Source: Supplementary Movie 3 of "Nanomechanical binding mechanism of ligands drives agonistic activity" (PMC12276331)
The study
The authors use single-molecule force spectroscopy and high-speed atomic force microscopy (HS-AFM) to compare how antibodies against the human receptor CD40 (ChiLob 7/4, several IgG subclasses) and its natural ligand CD40L interact with CD40.

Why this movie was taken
It looks at single molecules of hIgG2B, an IgG2 isoform described as rigid, with the extracellular part of hCD40. No cells are present: purified proteins were pre-mixed, placed on nickel-treated mica and imaged in buffer at room conditions not further stated. One panel; there is no fluorescence, and brighter should mean higher above the surface. The y-shaped overlay, added by the authors, marks the antibody (Fc and two Fab arms). In the legend shared with Movie 4, purple and magenta circles mark monovalent and bivalent bonds, white circles an unbound state. The purple diamond and dashed purple ellipse are not explained separately. Protein stuck to the tip may make molecules look larger. Clock 0 to 12.285 s, 40 frames, about 0.3 s apart. Scale bar 10 nm.

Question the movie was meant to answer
Does the antibody interact with hCD40, and how do its parts behave over time?

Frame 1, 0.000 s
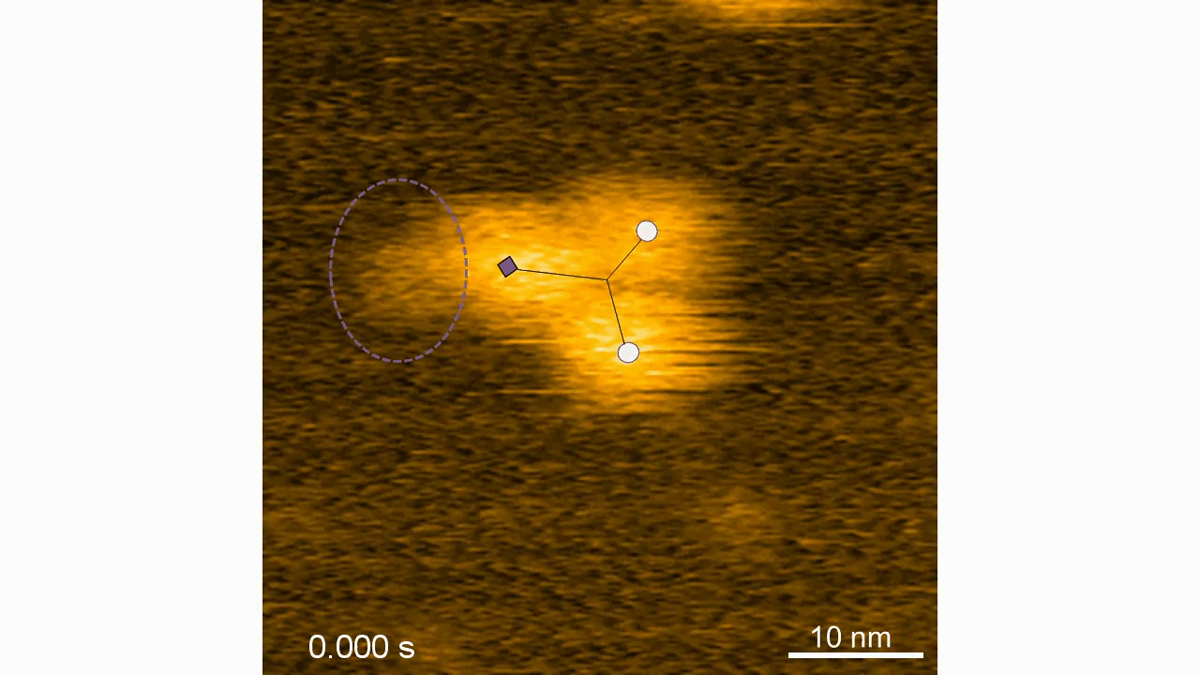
The system is a single human IgG2B antibody holding, by the authors' marking, one assembly of its target, the CD40 extracellular part. An IgG carries two Fab arms, each with an antigen-binding site at its tip, joined through a hinge to the Fc stem. On B cells and dendritic cells, trimeric CD40L gathers CD40 receptors together to start signalling. Other work shows that anti-CD40 IgG2 can activate CD40 by itself, and that disulfide-constrained, compact hinges favour this, probably by holding bound receptors close together (PMC4297290, PMC11993666). Here, without membrane or signalling, the movie can only test whether the antibody contacts CD40 and how its arms move.

At the start, the antibody lies on the mica with three lobes resolved, spanning roughly 20 nm, about right for an IgG slightly enlarged by the tip. In the companion movies the Y has one circle that is never marked bound, which must be Fc, and two diamonds that change with the binding state, which must be the Fabs. The diamond here carries the fill for a monovalent bond, so that arm is most likely a Fab holding CD40, the lower, fainter mass beyond its tip in the dashed ellipse. The two white circles then mark Fc and the unbound Fab, without saying which is which. By its shorter drawn arm, the quieter lobe is probably Fc; the lobe flanked by streaks, which hint at movement faster than the scan or tip disturbance, is probably the free Fab. Height alone cannot prove that the mass is CD40.

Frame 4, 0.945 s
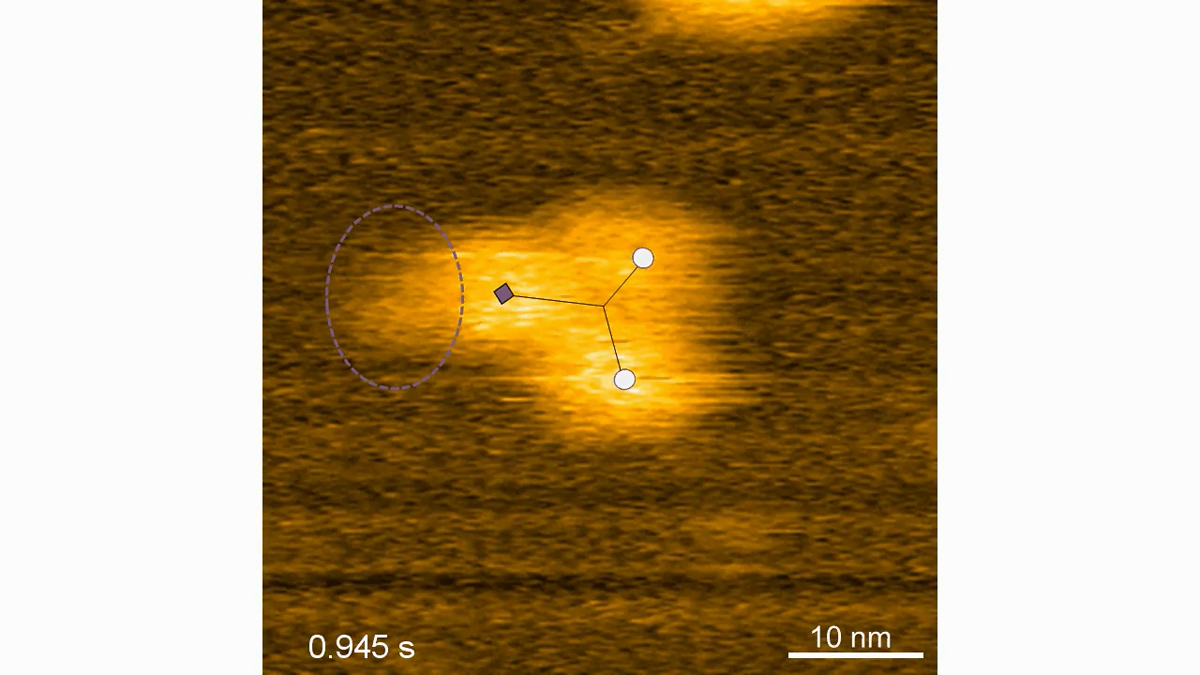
The antibody keeps its monovalent state and its conformation for this first second: the three lobes stay joined, the authors' Y keeps the same arm angles, and one Fab stays marked as bound to CD40. The whole complex is displaced by about 2 nm, but a neighbouring molecule shifts the same way, so this is mostly stage drift rather than the antibody crossing the mica.

The lower mass at the tip of the bound Fab travels with it and stays in contact through every scan. That is what a stable Fab–CD40 bond would give, although both could simply be held by the mica. Its faintness varies only as much as the scan noise, so there is no sign of new binding or release, and its identity as CD40 rests on the authors' marking and its position.

The presumed free Fab streaks again, most strongly around 0.63 s, then returns to the same outline. With nothing bound at its tip, it is probably held more loosely and wobbles within a scan, but intermittent tip contact would look alike. A steady shape fits a rigid hinge, yet surface adsorption could also impose it.

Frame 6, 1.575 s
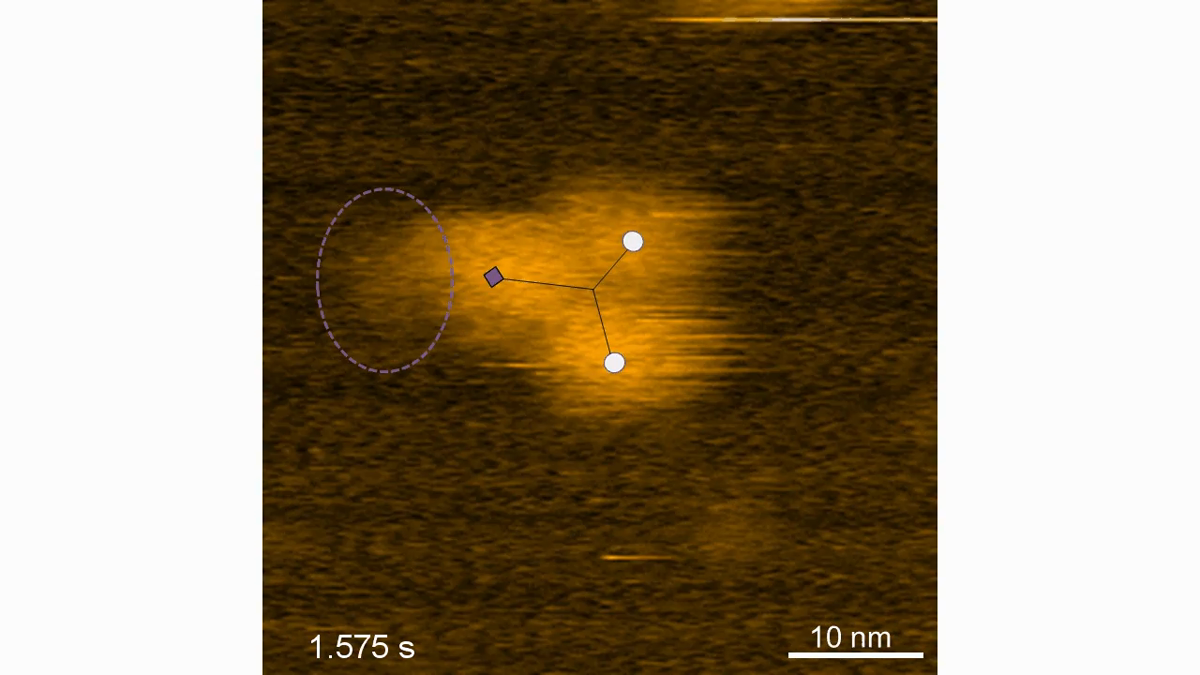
The antibody stays in the same monovalent state: three joined lobes, unchanged arm angles in the authors' Y, and one Fab still marked as holding CD40. The whole complex looks lower at 1.575 s, but this isn't the protein flattening or leaving the mica. The background darkens with it while a very tall spike crosses the neighbouring molecule, so the height scale was probably stretched. For the same reason, the fainter mass at the bound Fab's tip can't be read as CD40 dissociating; it dims along with the antibody and still touches it.

The presumed free Fab is quiet at 1.260 s, with a clear cleft between it and the bound arm. By 1.575 s its outer edge streaks again and the cleft is less distinct. That stop-and-start pattern fits an unbound arm wobbling about one position, its hinge angle on average kept, although intermittent tip contact remains possible, especially as isolated streaks also appear on bare mica in this scan.

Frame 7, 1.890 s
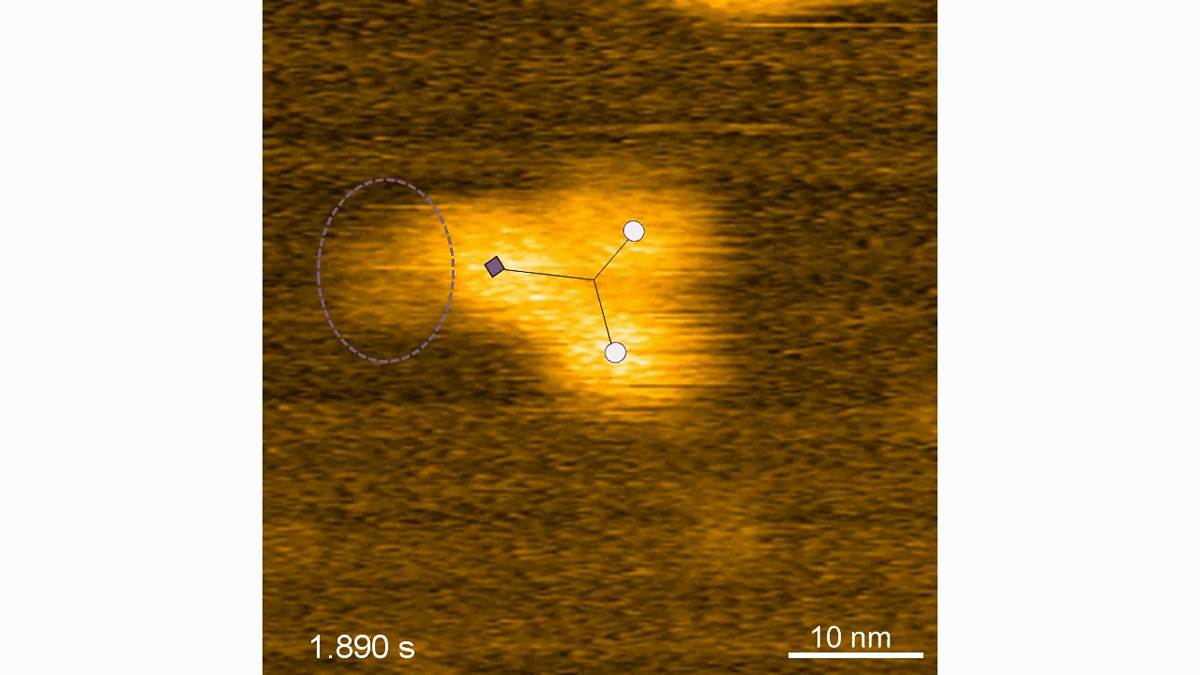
The antibody keeps its three-lobed shape and its single CD40 contact: the authors' Y has the same arm angles, one Fab stays marked as bound and the other two lobes as unbound, with no second site engaged. Its apparent height recovers together with the background once the tall spike has gone, which supports the reading that the dimming was a height-scale effect and not the protein flattening. The whole complex is displaced by less than 1 nm without rotating, too little to separate from drift.

The lower mass at the bound Fab's tip is clear again and still joined to it, so CD40 didn't dissociate during the dim scan. Its persistence favours a stable bond, though shared adsorption to the mica would also keep it there.

Within this scan, the bound Fab and the presumed free Fab stand highest, while the presumed Fc is slightly lower, perhaps lying flatter on the mica. The free Fab's outer edge still streaks, but its cleft from the bound arm is distinct again, fitting small wobbles about one position rather than a lasting hinge bend.

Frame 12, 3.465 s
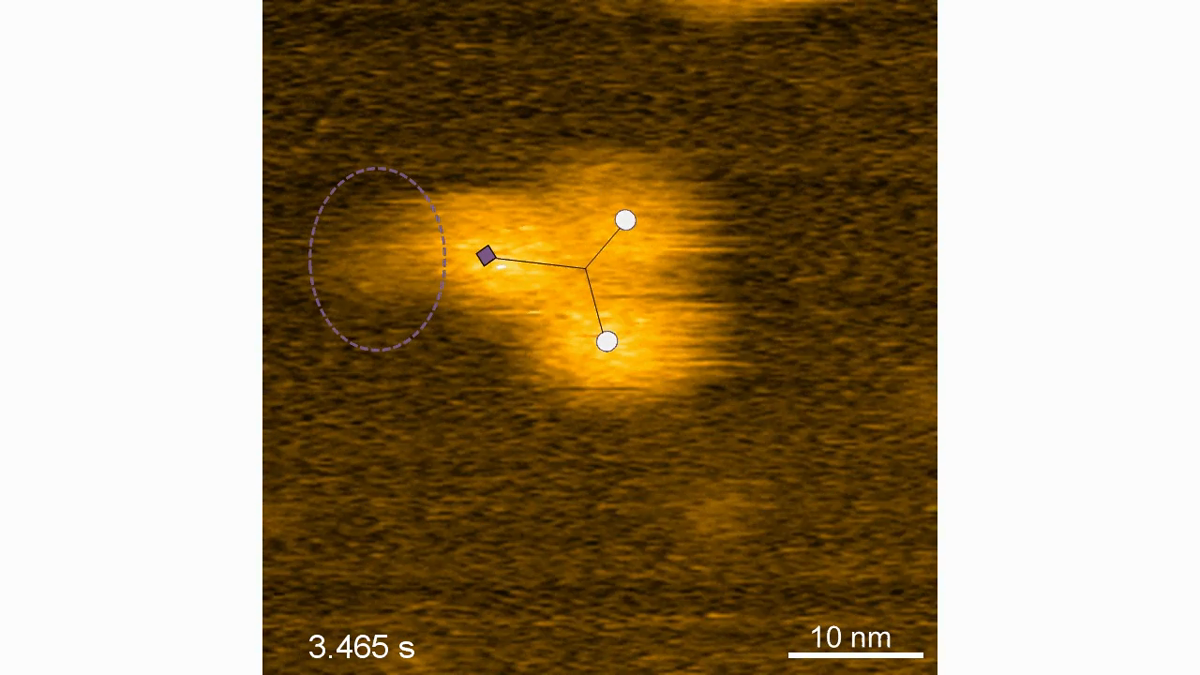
The antibody holds its conformation and its monovalent contact for another 1.6 s. The three lobes keep their relative positions, one Fab stays marked as bound and the other two lobes as unbound. The Y is identical in each scan, so it may be a fixed template rather than a fresh measurement, but the lobes themselves agree with it. The complex shifts by about 1 nm without rotating, again too little to separate from drift.

The presumed free Fab remains the most restless part. Streaks cut across it and into the cleft beside the bound arm at 2.205 and 2.835 s, its outer end looks abruptly clipped at 3.150 s, and its rounded outline is back by 3.465 s. Each excursion reverses within about one scan, fitting brief wobbling of an arm with no CD40 to hold, or tip disturbance, rather than hinge bending.

Streaks also run along the bound Fab and the adjoining CD40-like mass at 3.150 s. That mass then looks fainter but stays joined, so CD40 release can't be inferred.

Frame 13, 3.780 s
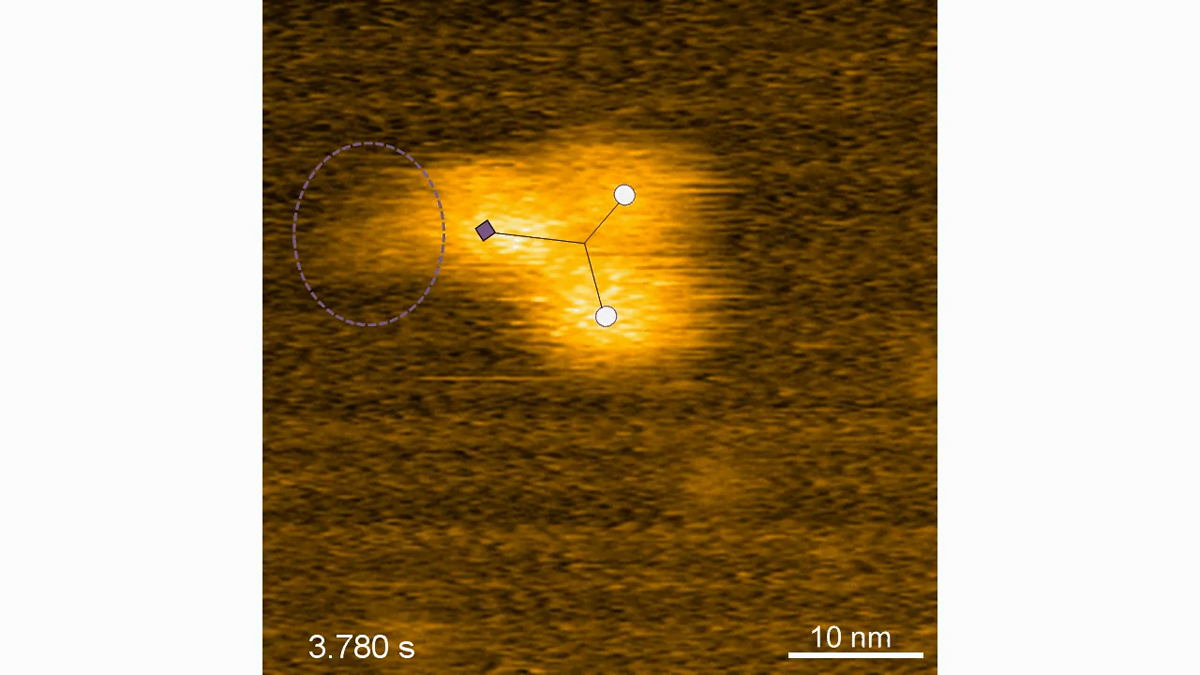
The antibody keeps its three-lobed conformation and its single CD40 contact: the lobes hold their relative positions, one Fab remains marked as bound and the other two lobes as unbound. The whole complex is displaced by about 2 nm in one scan, but a faint surface feature shifts by a similar amount, so this is drift rather than the antibody stepping across the mica.

The presumed free Fab and the hinge-facing part of the bound Fab look slightly higher than before, while the presumed Fc changes less. The free arm may have lifted a little, but one scan can't separate that from noise or a changed height scale. Its outer edge is still streaked.

The lower mass at the bound Fab's tip stays joined but looks more diffuse, and the authors widen their ellipse outward by about 1 nm. CD40's far end may be flexing while its contact with the Fab holds; low signal could give the same impression.

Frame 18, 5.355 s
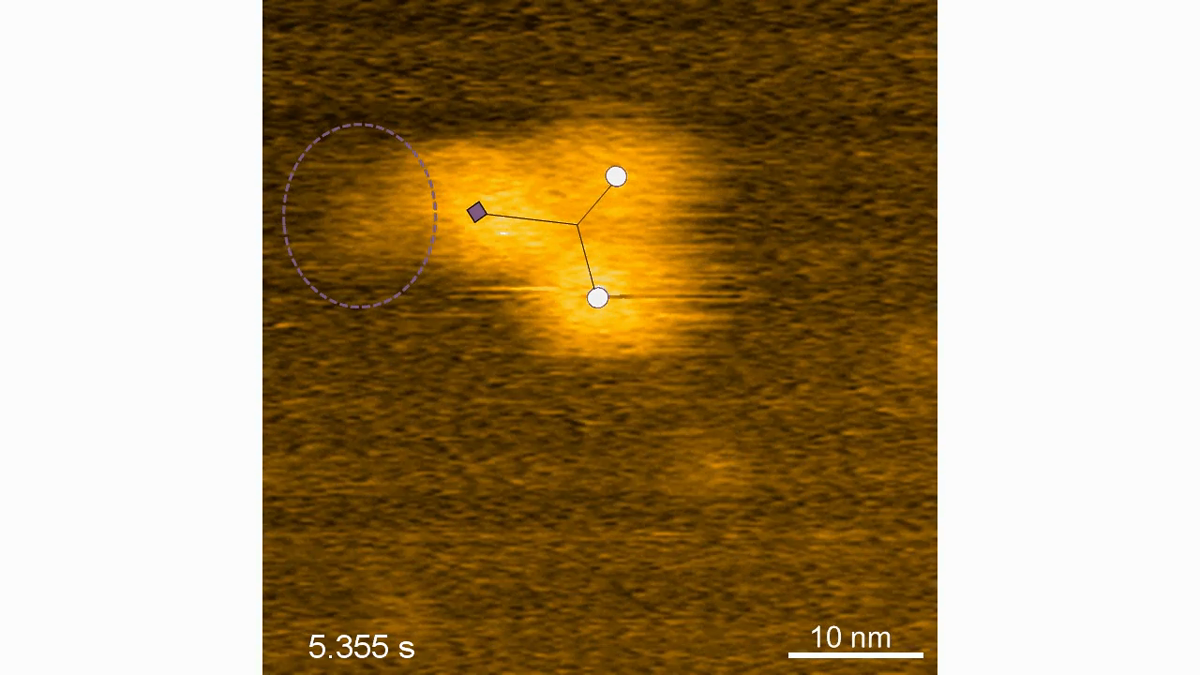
The antibody remains in the same three-lobed conformation and the same monovalent state, with no second Fab engaged: the lobes keep their arrangement and only one arm is marked as bound. The complex shifts by about 1.5 nm and the faint surface feature nearby shifts the same way, so this is mostly drift again.

The presumed free Fab becomes most restless at 4.725 and 5.040 s, when dark streaks cut across its hinge-facing side and outer edge, yet its rounded end stays in place. That fits rapid wobbling about one position, or brief tip disturbance. Its extra height at 3.780 s is gone by 5.355 s, but the bound arm and the background contrast soften too, so a real lift and return can't be claimed.

The authors' ellipse is narrower from 4.095 to 4.725 s, then widens again by about 1 nm as the mass beyond the bound Fab looks more diffuse. CD40's outer part may be flexing reversibly while its contact with the Fab holds; its edge is too faint to exclude noise.

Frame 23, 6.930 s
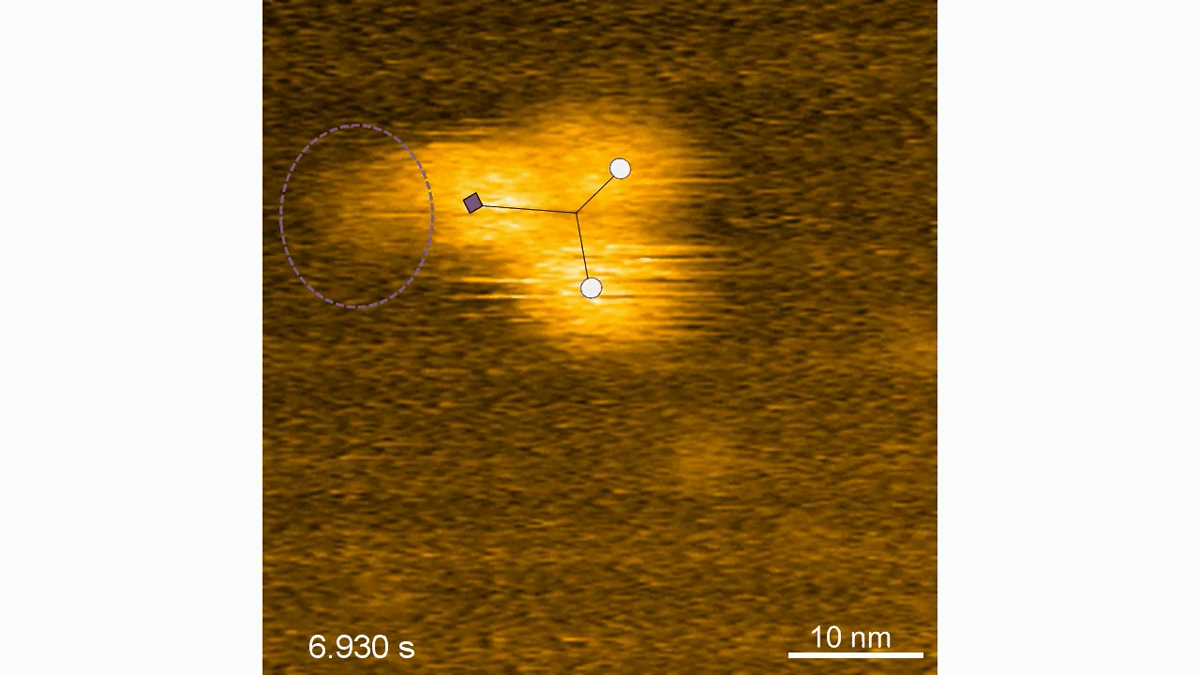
The antibody now makes its first clear movement against the mica, turning about its hinge region while its bound CD40 stays put, and largely swings back. At 5.985 s the presumed free Fab shifts 1–2 nm toward the bound arm, the presumed Fc flattens and reaches outward, and the bound Fab swings about 2 nm. The faint surface feature hardly moves, so drift is unlikely. The pose lasts about three scans, to 6.615 s, and by 6.930 s the lobes are close to their former places.

Most of this is rotation of the whole molecule: in the authors' Y the two unbound arms turn 17–18° and the bound arm about 10°. The difference means that the drawn angle between the two Fabs closes from about 115° to 109°, while that between bound Fab and Fc opens. A small hinge bend may therefore accompany the turn, as limited as expected for a rigid IgG2, but near the precision of these lobes. Weak adsorption would allow such a turn. Heavy streaking through the free Fab and along the bound arm's edge means that tip pushing could have caused it.

The CD40-like mass stays joined and moves less than about 1 nm while the Fab's tip swings past it, and the authors leave its ellipse in place. Fab and CD40 therefore probably pivot at their contact, with CD40 perhaps held by the mica.

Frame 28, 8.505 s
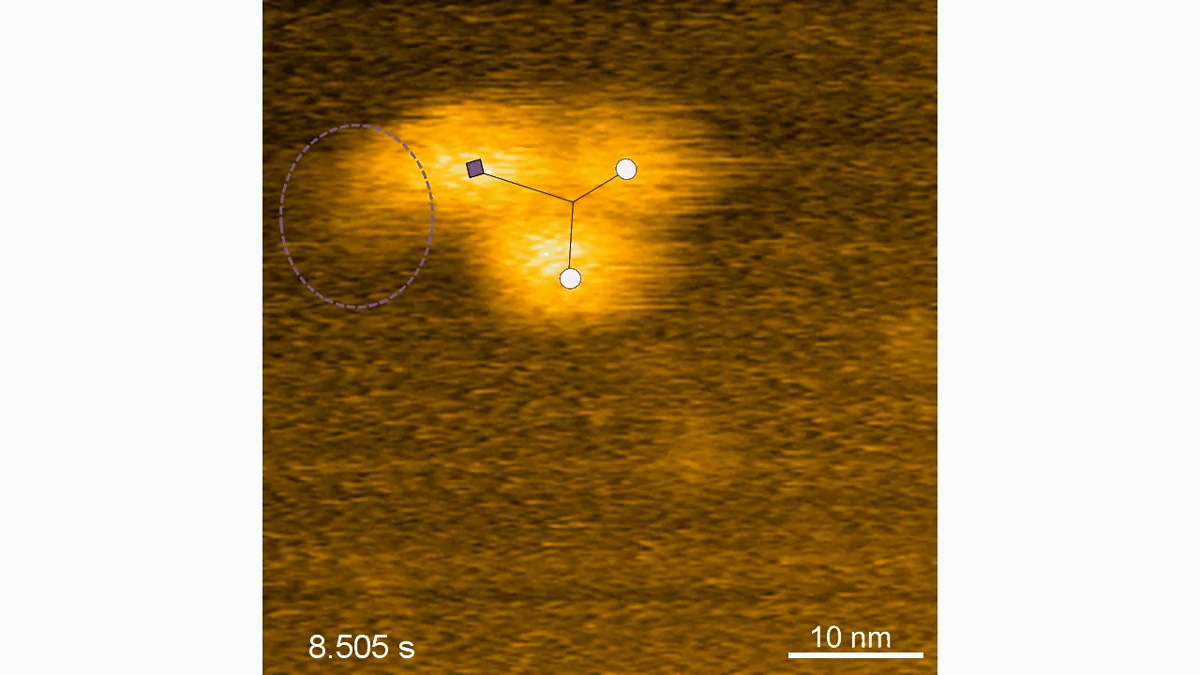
The antibody pivots on the mica again, in the same sense as at 5.985 s, still holding its CD40 through one Fab and engaging none with the other. It turns slightly at 7.560 s, returns by 7.875 s, then turns further at 8.190 s and holds that pose at 8.505 s. The bound Fab moves about 2.5 nm and the presumed free Fab shifts toward it, while the faint surface feature hardly moves. All three arms of the Y rotate together by 12–14°, leaving the angle between the Fabs unchanged, so the antibody probably hops between two surface poses as a nearly rigid body.

The free Fab streaks heavily through the transition, then stands as a tall, smooth dome with a clear cleft from the bound arm. It has probably found a temporary hold on the mica, although gentler tip contact could also quiet it.

The CD40-like mass stays joined but barely follows: it is still in its old place at 8.190 s and has shifted only about 0.5 nm by 8.505 s, with its ellipse unmoved. The bound Fab again seems to swing about its contact with a CD40 that is held in place, probably by the mica.

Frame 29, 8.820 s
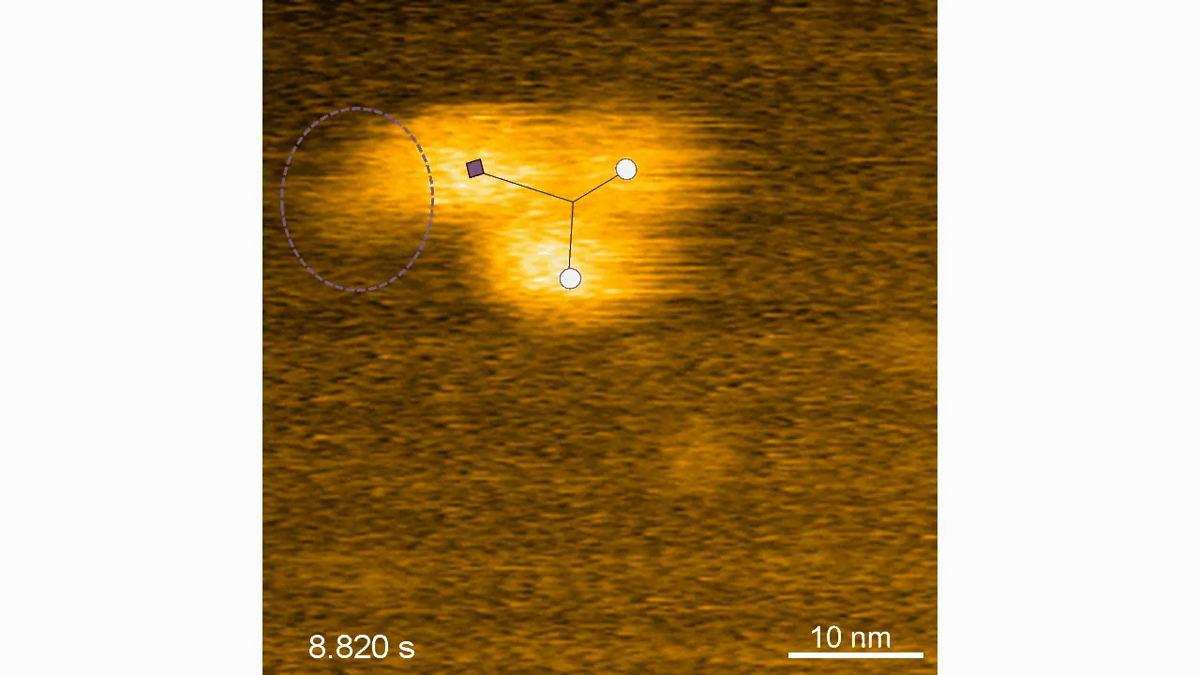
The antibody keeps its newly turned pose and its monovalent CD40 contact for a further scan: the authors' Y is unchanged, one Fab stays marked as bound and the other two lobes as unbound. The pose has now lasted three scans, which supports a second resting position on the mica rather than a momentary tip push.

The presumed free Fab holds its place and remains a tall, largely smooth dome, so its hold on the mica has lasted. Mild streaks return along its side facing away from the bound Fab and blur the gap between it and the presumed Fc. They lie on the same side of both lobes, so slow tip tracking down a tall edge explains them better than arm wobble.

The CD40-like mass now looks slightly higher and well joined to the bound Fab. The authors shift its ellipse by a little over 1 nm, in the direction the Fab tip had already swung, while leaving the Y fixed. CD40 may be catching up by swinging about its contact; its diffuse edge keeps this tentative.

